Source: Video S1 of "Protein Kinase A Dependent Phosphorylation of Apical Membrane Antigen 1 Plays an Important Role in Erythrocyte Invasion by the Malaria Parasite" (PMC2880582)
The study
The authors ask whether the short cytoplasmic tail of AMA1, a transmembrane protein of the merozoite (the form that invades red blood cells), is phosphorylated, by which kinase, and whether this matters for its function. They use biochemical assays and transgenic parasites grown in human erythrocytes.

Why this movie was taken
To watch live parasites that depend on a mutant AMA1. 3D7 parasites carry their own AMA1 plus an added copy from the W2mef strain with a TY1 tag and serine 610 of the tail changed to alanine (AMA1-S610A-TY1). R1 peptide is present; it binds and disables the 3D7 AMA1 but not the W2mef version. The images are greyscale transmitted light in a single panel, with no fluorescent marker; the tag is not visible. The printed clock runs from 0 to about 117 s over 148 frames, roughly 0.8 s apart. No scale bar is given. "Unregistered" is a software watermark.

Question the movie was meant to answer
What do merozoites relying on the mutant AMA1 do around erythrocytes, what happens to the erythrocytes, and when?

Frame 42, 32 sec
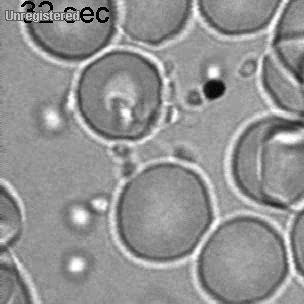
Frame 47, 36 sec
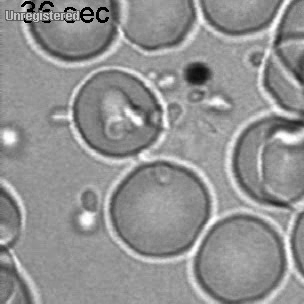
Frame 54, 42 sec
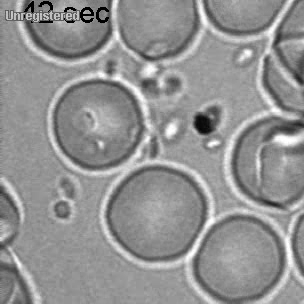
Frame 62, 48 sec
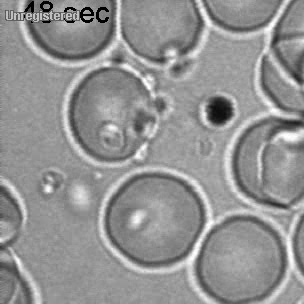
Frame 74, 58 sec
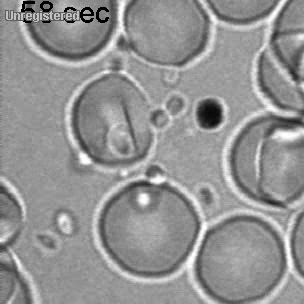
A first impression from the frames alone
A ring-like body may have been on the crenating cell from about 29-33 s, earlier than the 42 s start in the notes, so early entry fits better than the notes allow. Seen: the sampled frames at 29, 33, 36, 39, 42, 43, 46, 48, 50 and 58 s all show at least one ring-like body on this cell's face. From 33 s one usually lies a little below centre, toward the place later held by the persistent ring. Established (cited in the notes): crenation begins on average 31-38 s after entry is complete. Inference: counting back from onset at 60-62 s puts completed entry at roughly 22-31 s, when many merozoites covered this cell. If the 29-33 s ring is the later ring, its residence approaches the usual delay, and the notes' argument against entry (only about 18 s) weakens. If so, the S610A copy may have supported one early, hidden entry. Identity across the creasing at 36-40 s is not established, and contact began only at 20-25 s, which leaves little time for entry.

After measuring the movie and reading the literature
Early ring on crenating cell: probably surface merozoite
In one filmed red cell, ring-like malaria merozoites lie over the cell from about 28 seconds, but they cannot be followed as one body and more likely sit on the outside than show a hidden early entry.

The test that would decide this, placing the rings inside or outside the membrane, cannot be run on one focal plane, and tracking did not establish identity. All that follows is one cell in one movie.

The question is whether a merozoite relying on S610A AMA1 slipped into the dimpled erythrocyte early, before the ring noted at 42 s, so that its stay matches the usual delay before crenation.

The early rings are there. Merozoites first touch this cell at 19-21 s. A faint ring is on the face at 28 s, a clear one at 29.5 s, and a ring or dark disc lies near the centre in most frames to about 40 s.

They are not shown to be one parasite. At 29.5 s there are three rings; two move to the rim within two frames. At 40-41 s a second body appears low on the face and by 43-46 s is the clear lower ring, while another ring or crescent sits higher. First about 30 px apart, the two close to about 16 px and stay paired until the outline buckles at 62-63 s. So the persistent lower ring probably arrived at about 41 s; the early ring may survive as the upper partner. Forward and backward tracks are 27 px apart at f52, and a ring filter did not beat bare cells.

Timing is also unfavourable. Published delays put completed entry at about 24-31 s, 3-12 s after first contact, against mean pre-invasion plus internalisation of about 19-24 s. A fast event is possible. But with R1 or RON2 peptide, erythrocytes crenate without being entered, so crenation is no clock for entry.

Outside is favoured, not shown. The bodies rearrange and change focus between frames, though folding could contribute. On the cell below, bodies over the face later leave it, and one straddling the rim moves over the face, so projection within an outline does not mean entry. After crenation a pair hangs outside the lower rim with similar spacing, but the link is lost through crenation and my exterior-arc check was unreliable.

The source already describes attack at 28 s, loss of shape at 63 s, at least three attached merozoites and surface arrest, and about 20% invasion by S610A. Its Figure S2 was unavailable. The ordinary reading is best: blocked merozoites on the surface of a crenating cell.

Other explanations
1. One early entry, the f36-38 ring being a body still there at 62 s. About 6%. For: a ring near centre in most frames from 28 s, about 34 s of residence if it is one body; the source reports about 21% invasion for S610A with R1, so some entries are expected. Against: first contact is at 19-21 s; entry complete 31-38 s before onset means about 24-31 s, only 3-12 s after contact, whereas published mean pre-invasion (9-13 s) plus internalisation (10-11 s) is about 19-24 s, and the source quotes about 11 + 17 s. These are means, so a fast event is not excluded. No progressive entry is seen; the tracks do not join.
2. Later entry, by the lower ring arriving at about 41 s or the upper one after it. About 10%. For: the bodies stay low in the crease from 43 s to crenation; contact to crenation is about 40 s, and echinocytosis can follow completed entry by 20-60 s (a check introduction). Against: only about 20 s remain, at the short end; the bodies still shift and change focus.
3. Optical ring made by the dimple and crease. About 5% for the whole series, more for single frames such as f42-f44. For: bright-lined dark discs in the dimple, and the ring filter does not beat its null. Against: clear rings of free-merozoite size at f38, f58, f65-f67 and f71.
4. A pre-existing inclusion: a faint dark spot at lower right in f1-f26. A few per cent: smaller, fainter and more eccentric, but not followed after merozoites arrived.

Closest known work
Nearest: PMC2880582 (opened; source): same movie, same contact and crenation times, surface arrest; it does not follow the rings. PMC4344246 (opened, passages): filmed 3D7 and other strains, means of 9-13 s pre-invasion, 10-11 s internalisation and 31-38 s from completed entry to echinocytosis; echinocytosis without invasion under R1 or RON2 peptide. Same phenomenon; differs in blocking with peptide and no S610A copy. PMC5048298 (opened, passages): says S610A parasites bound and vigorously deformed erythrocytes but could not invade, citing the source. PMC2816683 and PMC8206130 (abstract listings only): calcium imaging and lattice light-sheet invasion studies. Left as new: only the frame-by-frame description of rings on this one cell; no new biology.

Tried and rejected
Automatic ring filter: no better than its null on bare cells. Re-anchored patch tracking: tracks do not meet, and blank cell face also scores up to 0.9. Texture segmentation of the echinocyte merged it with neighbours; exterior counts discarded. A hand-centred exterior arc found bright pixels at f86-f87 and f95 as well as at f100 and f106, none at f88-f94 and f96-f98, but missed the plainly visible pair at f99 and f102, so it is no evidence for or against the pair emerging from the face. Pair spacing agrees but is not specific. The circle fit slips by several px where merozoites crowd the rim (e.g. f65-f68), so small displacements were not interpreted. Separations in a check use positions placed by eye, not an independent detector.

